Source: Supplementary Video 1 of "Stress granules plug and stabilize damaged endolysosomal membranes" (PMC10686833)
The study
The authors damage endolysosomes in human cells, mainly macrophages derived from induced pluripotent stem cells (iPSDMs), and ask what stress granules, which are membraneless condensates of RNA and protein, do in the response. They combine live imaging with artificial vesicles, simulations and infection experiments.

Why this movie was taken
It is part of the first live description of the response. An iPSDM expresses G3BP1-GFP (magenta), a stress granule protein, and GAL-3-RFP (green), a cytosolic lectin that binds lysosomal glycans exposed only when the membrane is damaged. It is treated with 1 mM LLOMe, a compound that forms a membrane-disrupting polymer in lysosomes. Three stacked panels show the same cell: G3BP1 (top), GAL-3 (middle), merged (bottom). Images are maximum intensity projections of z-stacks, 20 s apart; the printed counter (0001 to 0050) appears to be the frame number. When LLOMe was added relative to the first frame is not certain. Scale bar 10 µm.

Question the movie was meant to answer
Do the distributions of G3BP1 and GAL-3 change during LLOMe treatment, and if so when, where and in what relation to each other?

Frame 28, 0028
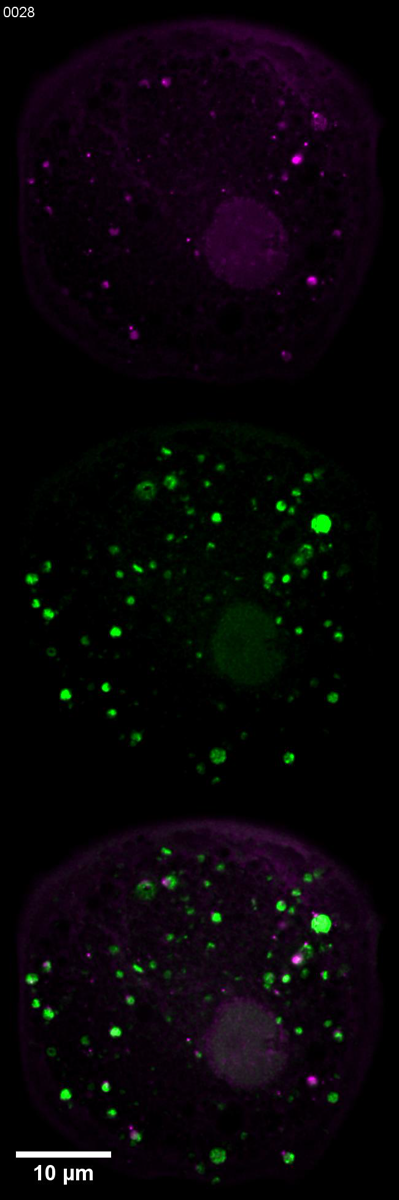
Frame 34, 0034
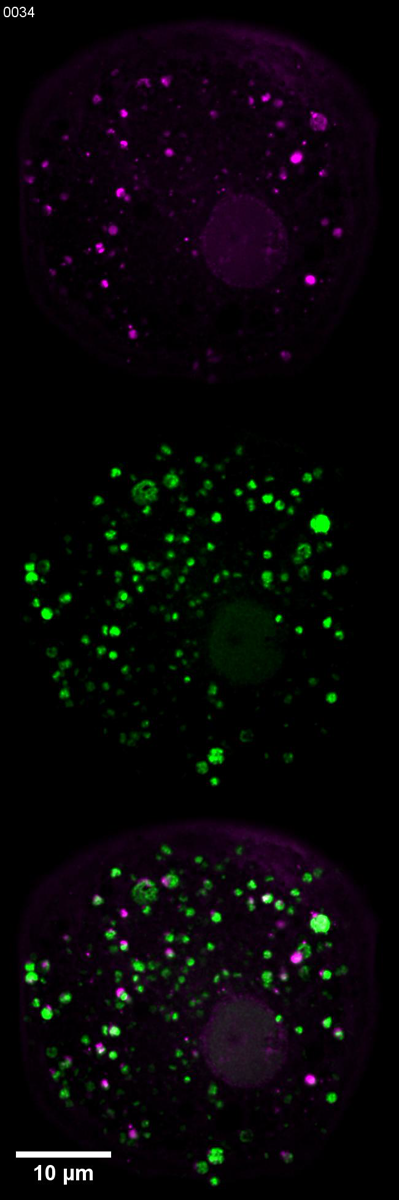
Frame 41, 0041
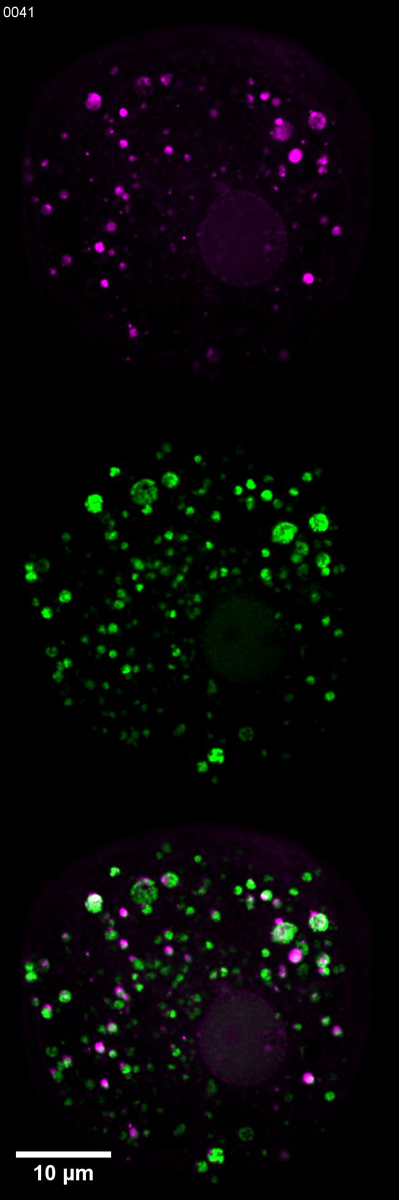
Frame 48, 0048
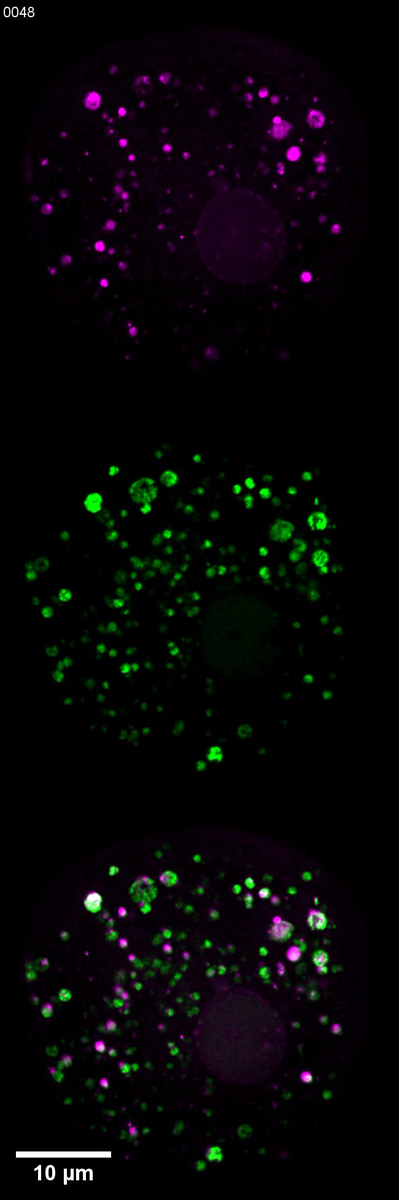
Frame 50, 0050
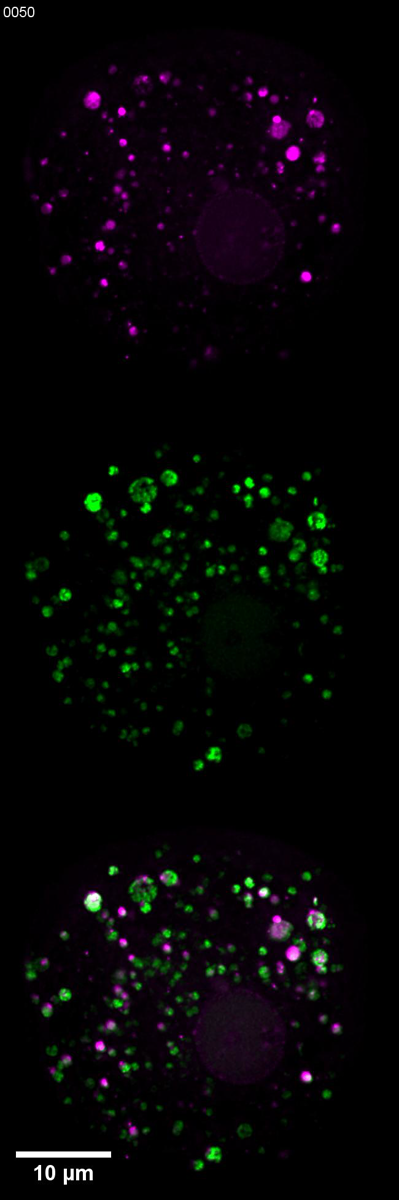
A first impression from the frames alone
Single organelles pass from GAL-3-bright to G3BP1-dominated, while an immediate neighbour keeps GAL-3 and gains little G3BP1. Seen: this organelle is strongly GAL-3 labelled at 0026, carries both proteins at about 0028-0031, looks mainly G3BP1 from about 0036, and is a lobed G3BP1 structure at 0043-0050. The organelle beside it stays GAL-3 positive with no bright G3BP1, so field-wide bleaching or defocus cannot explain the exchange. The notes treat divergence mainly on one large late endolysosome; its recurrence on small organelles suggests a handover. Inference: G3BP1 condensation may accompany resealing (glycan hidden, trapped lectin degraded), displace or mask GAL-3, or mark organelles whose glycans are lost. Small axial shifts or two overlapping organelles remain possible.

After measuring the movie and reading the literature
Damage marker fades while repair protein grows
In 17 of 62 tracked compartments of one damaged human macrophage, the damage marker galectin-3 flooded in and then lost over half its signal while the stress-granule protein G3BP1 grew there, but galectin-3 faded about as often in compartments with little G3BP1, so the two changes are not shown to be linked.

Galectin-3 enters a lysosome when its membrane breaks and binds sugars inside. G3BP1 condenses at the same sites, and the source paper describes both as accumulating together. The first reader saw one organelle pass from galectin-3 to G3BP1 while its neighbour did not, and proposed a handover.

The causal part could not be tested properly: no live knockout movie, raw stacks or leak probe. The test that could be run went against it. Of 32 organelles with G3BP1, 18 lost over half of their galectin-3; of 30 with little G3BP1, 13 did (p=0.45).

The exchange itself is there. The target lights up with galectin-3 at frame 25, reaches 198, then falls to 91 by frame 33 and 42 by frame 49, while G3BP1 climbs from 16 to 119 and becomes lobed. A neighbour opening in the same frame gains galectin-3 (137 to 193) and little G3BP1. Seventeen of 62 tracked organelles show loss with G3BP1 growth, in one cell. The flank condensate does the reverse, as do six of 35 G3BP1-rich tracks. Bleaching is real, but too slow and too general to explain the target.

It recurs. In Video 8 one organelle loses about 60% of its galectin-3 in about 25 s as G3BP1 rises, while the next gains galectin-3; a jump at frames 65-66 spoils the onset but not the decline. In Video 2 at least four organelles shift and two do not, partly in synchrony.

Within the Video 8 organelle, galectin-3 is not lost most where G3BP1 grows most, which argues against displacement. Fast loss is commoner with G3BP1 at one threshold (9/33 versus 2/44), but not at its neighbours. In the paper, blocking granules with cycloheximide leaves galectin-3 area unchanged, while G3BP knockout cells have more galectin-3: population data pointing both ways. I infer that galectin-3 is transient at some organelles and that G3BP1 growth runs beside it; resealing remains possible.

In the passages and figures examined, the paper does not report the loss. Fig. 1h appears to show the Video 8 organelle but stops at +30 s; Fig. 1i ends at a plateau; Extended Data Figs 1, 7 and 8 show fixed or summed puncta. The nearest paper opened, PMC11649789, shows galectin-3 restraining stress granules in populations. New is only the single-organelle time course and its variability.

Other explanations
1. G3BP1 plugs and helps reseal the organelle, then GAL-3 is hidden or degraded (about 18%). For: the plug model, the threshold-dependent early enrichment, more GAL-3 in G3BP knockout cells. Against: 13/30 G3BP1-low organelles lose GAL-3 and 14/32 G3BP1-high keep it; 6/35 gain it late; unchanged GAL-3 area with cycloheximide or emetine. Knockout recruitment is also faster, which could alone explain the higher area.
2. G3BP1 displaces or masks GAL-3 (about 7%). Against: pixel test and flank condensate.
3. Axial motion, overlap or focus (about 15%). For: Video 8 jumps between frames 65 and 66 (correlation 0.94 to 0.75; GAL-3 14 to 51 in one frame); projections hide overlap. Against: the decline lies in a continuous stretch (0.94-0.98), both colours share one structure, and the neighbour behaves oppositely.
4. Bleaching of slowly exchanging RFP (about 5%). For: real bleaching in the main movie; in Video 2 several organelles fall together over frames 31-37 (ratios 0.36-0.60). Against: speed, same-age neighbours, others at 0.93-1.33.

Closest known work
Nearest opened: PMC11649789 (passages): galectin-3 inhibits stress granule formation on damaged lysosomes via PKR-PACT; Gal3 knockdown raises G3BP1 puncta. Same two proteins and an antagonism, but population counts. Left as new: the live time course on one organelle, GAL-3 declining as G3BP1 grows, and its heterogeneity.
PMC10686833 (source, passages and figures): same movies; plugs and arrival order, no decline.
PMC11731705 (passages): LC3 recruited to and lost from mycobacterial vacuoles, live; GAL-3 fixed only, no G3BP1.
PMC4868309 (passages): galectin-3-mOrange live at rupturing Shigella vacuoles; onset, not loss.
PMC13358411 (search abstract only, a check, not opened): RNF115 loss delays Gal3 removal; clearance of Gal3 as such is known.

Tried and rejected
Against the reading: no overall correlation of GAL-3 loss with G3BP1 (rho -0.15, 73 tracks; rho -0.08, partial -0.03, 62 tracks); 18/32 versus 13/30, p=0.45. The same tracking does detect the target (retention 0.40, G3BP1 85), so the null can see a case. The 6-frame 60% result (p=0.01) was not accepted: one of 12 settings, lost at neighbouring thresholds. Displacement rejected by pixels. Dropped for identity switches: late first-breach trace, Video 2 'ring423' and 'm297'. Video 2 linked sample (10 objects, one of them the scale bar) not used for correlation.

